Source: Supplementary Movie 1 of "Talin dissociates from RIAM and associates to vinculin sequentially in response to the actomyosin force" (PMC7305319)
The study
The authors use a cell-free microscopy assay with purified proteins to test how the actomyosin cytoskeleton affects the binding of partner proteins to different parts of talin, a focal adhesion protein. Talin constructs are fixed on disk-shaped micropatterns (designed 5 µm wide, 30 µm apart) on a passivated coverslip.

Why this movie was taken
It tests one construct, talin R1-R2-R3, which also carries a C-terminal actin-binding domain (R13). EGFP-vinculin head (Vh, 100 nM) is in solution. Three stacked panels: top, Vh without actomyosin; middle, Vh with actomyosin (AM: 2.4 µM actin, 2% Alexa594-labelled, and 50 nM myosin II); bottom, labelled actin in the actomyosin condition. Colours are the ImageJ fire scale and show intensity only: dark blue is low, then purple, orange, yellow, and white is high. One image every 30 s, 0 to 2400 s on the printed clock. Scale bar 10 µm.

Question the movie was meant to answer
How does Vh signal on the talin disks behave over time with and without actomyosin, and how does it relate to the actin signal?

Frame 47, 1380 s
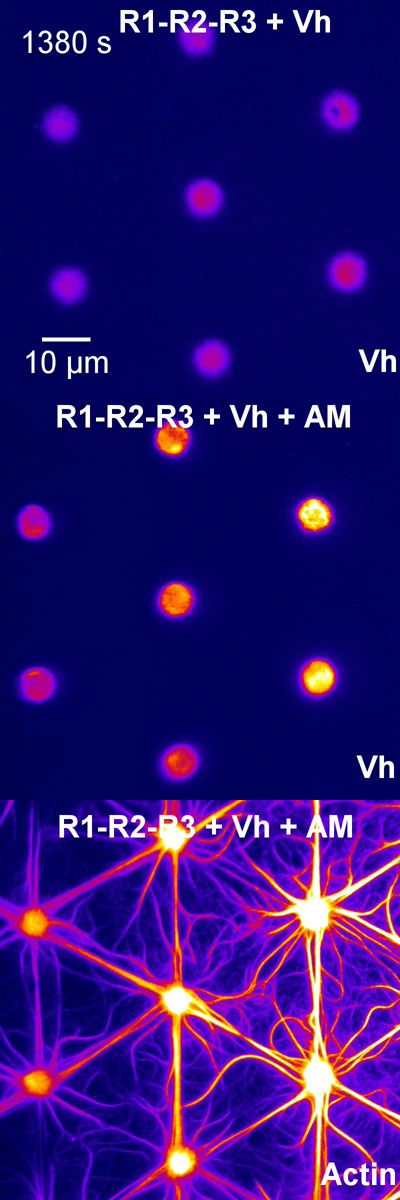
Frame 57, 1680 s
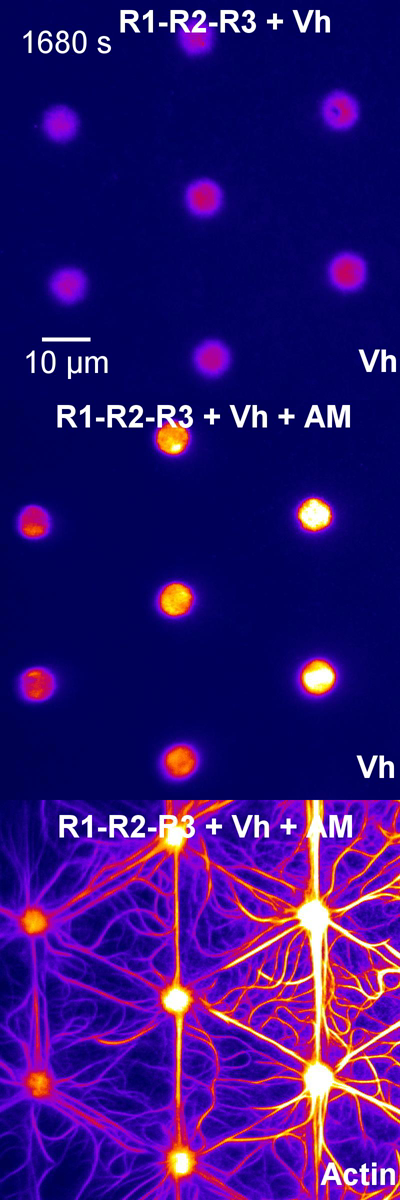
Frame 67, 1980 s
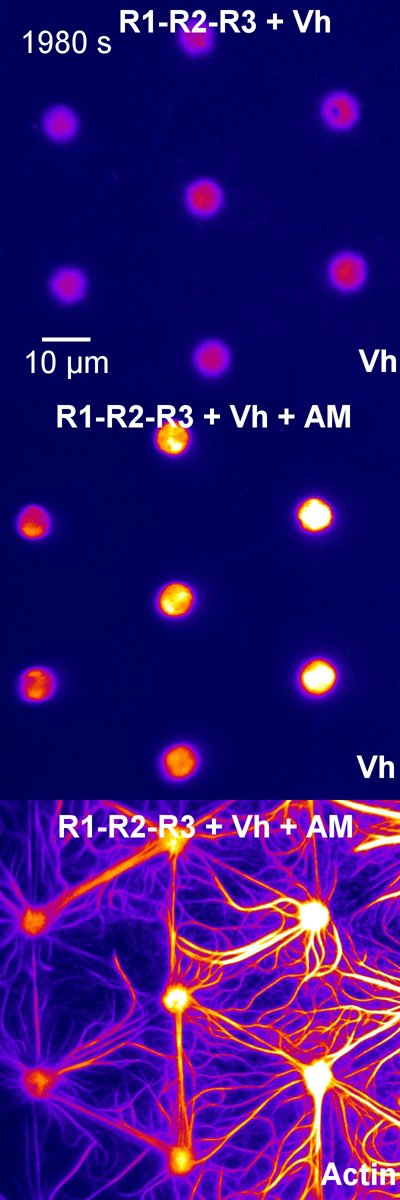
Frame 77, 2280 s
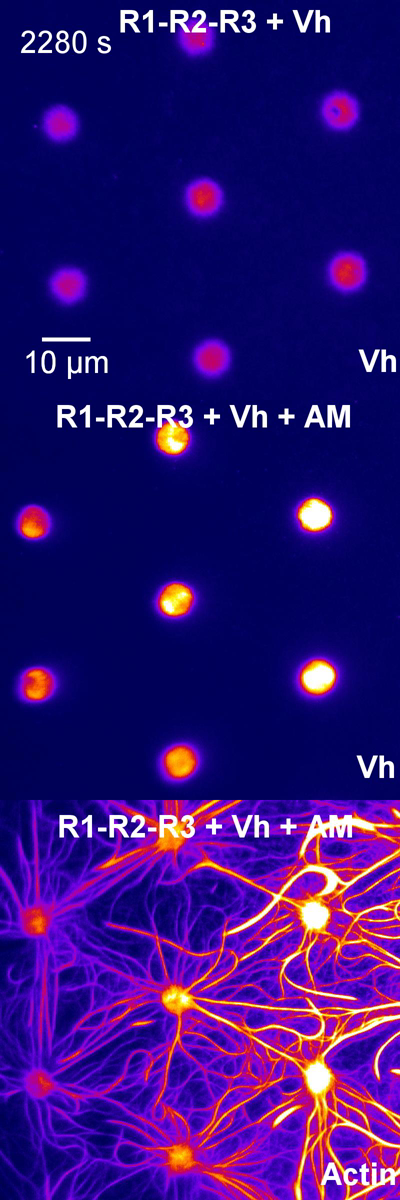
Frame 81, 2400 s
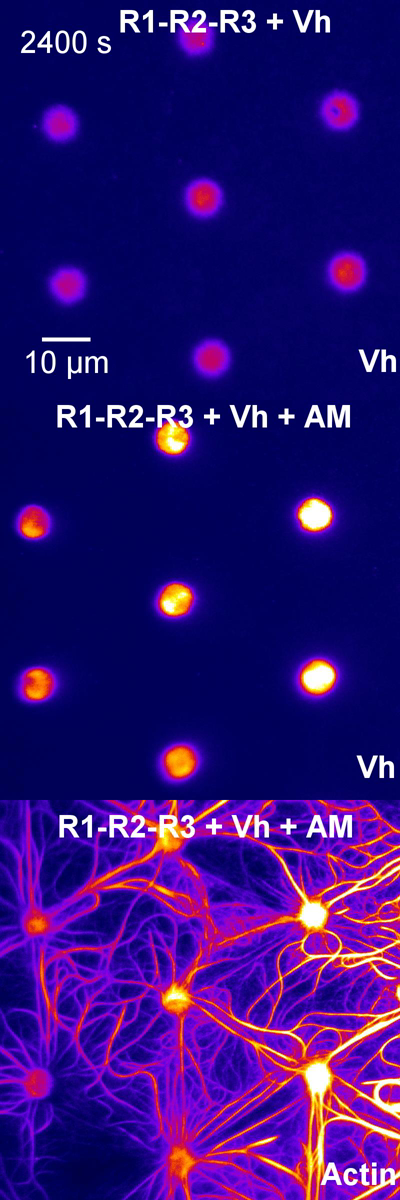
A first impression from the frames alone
Late Vh is uneven within disks, and the pattern persists. Seen: after disks seemed to fill, several keep a lasting internal pattern. The upper left disk is brighter in its lower part, the lower left is patchy with a darker zone, and the central and top disks have brighter sectors. The patterns last many minutes while the bundles outside are remade. Vh-only disks stay smooth, apart from one fixed defect. Inference: talin may have opened in sub-disk domains set by where filaments pulled, and Vh then fixed that pattern. This qualifies the earlier note that disks fill evenly.

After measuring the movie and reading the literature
Lasting uneven vinculin inside force-loaded talin disks
In 4 of 7 talin disks pulled by contracting actin, vinculin became clearly patchy and stayed patchy for minutes while actin thinned, but where actin lay explains early vinculin gain in most disks and not the final pattern.

The observation holds, in fewer disks than it might seem. In 4 of 7 actomyosin disks late vinculin head (Vh) varies by 13-20% across the interior, against 3-7% in five Vh-only disks; the sixth has a fixed defect (18.5%). The bottom disk is no worse than control, and the two right disks are too clipped to judge.

The pattern outlasts the actin arrangement. Over 300 s Vh maps correlate at 0.83-0.96, actin maps at 0.37-0.58. From about frame 52, actin falls everywhere in the five measurable disks and Vh falls nowhere. This is retention, with growth continuing. It was not a pattern fixed at first filling: of the five less clipped disks only the upper left shows its final map by frame 31, and the central disk consolidates around frames 51-55.

The proposed cause is untested. No image of talin or force exists here. Two required predictions came out against it: final Vh follows neither time-integrated nor current actin, and after about frame 45 Vh gain shows no reliable relation to actin. What survives is early. With one rule for all disks, Vh gain matches actin within the same disk in 5/7 disks here, 6/6 with R11 and 6/7 in Movie 7, above 94% of rotated maps in 5/7, 4/6 and 5/7. Colour leakage is far too small to explain this. But R7-R8, which hardly responds to force, also passes in 5/6 disks, with much smaller gains that are then mostly lost. The match therefore shows that Vh and actin arrive together, not that force opened talin in domains.

Repeats are mixed. R11 is more uneven (6/6 disks). Movie 9, the nearest R1-R2-R3 condition, is only mildly uneven. Retention is complete in 6/6 Movie 9 disks and 5/6 R11 disks, incomplete in 3/7 Movie 7 disks, and mostly absent with excess RIAM or with R7-R8. Poor retention where binding is weak fits a stable Vh-talin complex as the keeper of the pattern, but this is inference. Uneven talin, moved talin and focus effects remain open; early-signal proxies speak only weakly against the first.

The source paper prints uneven disks and banded kymographs without discussing them in captions or passages read. It already states that vinculin locks stretched talin and that Vh leaves slowly; single-molecule work agrees that bound vinculin prevents refolding. Lasting Vh is therefore expected. New here is the micrometre map and its mismatch with integrated actin: a modest new case of a known kind.

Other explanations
1. Pre-existing talin density or defects (about 20%). For: fixed defects exist (Vh-only defect disk early-late r 0.95); LL has a Vh speck from the first frames; Movie 9 AM has one disk with early-late r 0.47. Against: Vh before actin does not predict the late map in Movie 1 (r -0.24 to 0.25, 7 disks) while Vh-only disks keep theirs (0.19-0.95); early RIAM does not predict late Vh in Movie 7 (-0.18 to 0.31, 7 disks). Both proxies are weak: early signal is dim, late Vh clipped.
2. Talin moved, clustered or stripped (about 15-20%; can coexist). For: compact late Vh in R11, narrowing RIAM in Movie 7 and in Fig. 3b-c. Against: Vh half-max radius in Movie 1 does not shrink (UL 13.9 to 14.3 px, C 14.7 to 15.3; T slightly smaller but under the label). Untested directly.
3. Leakage or copying of current actin (under 5%): slopes above, a check.
4. Optical height or focus effects (about 5%): TIRF or spinning disk, not said which for this movie; not excluded.
5. Unequal Vh access through dense actin (about 5%): would make gain anticorrelate with actin; seen late in some disks without significance, opposite in LL.

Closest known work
Nearest opened: PMC7305319 (source). Same: assay, Vh gain on actomyosin arrival, slow Vh release, uneven disks printed. Left as new: the measured within-disk map, its consolidation, retention where actin thins, and the failure of integrated actin to predict it.
PMC10354202 (opened, passages): single molecules; vinculin binding stops talin refolding and the head alone binds R3 more stably than full-length vinculin. Explains retention; no spatial pattern.
PMC13752342 (opened, passages): stretched R11 self-associates; may bear on compact R11 patches, not R1-R2-R3.
PMC12757075 (opened, passages): related micropatterned assay; VASP patches that form without actin, a different cause.
The source's references 20 and 21 (earlier disk assay, locking) did not appear in searches and were not opened; they could already show uneven disks. PMC8009661, PMC3580286: search abstracts only, cell studies.

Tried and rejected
Late Vh as a map of integrated or current actin: rejected on display data. Pattern fixed at first filling: true for UL only of the five less clipped disks. Late reversal (Vh gaining where actin is low): lost under rotation, opposite in LL. Swapped-disk test pooled over all times: own 0.04, swapped -0.09, no signal. Leakage: rejected. Shrinking Vh footprint in Movie 1: not found. My first statement that retention repeats generally: withdrawn after a check. My first hand-picked early windows: replaced by the per-disk rule, which lowers C from 0.65 to 0.21. Limits: few disks, one field per movie, smoothed correlated pixels, display scaling, clipped actin and Vh.

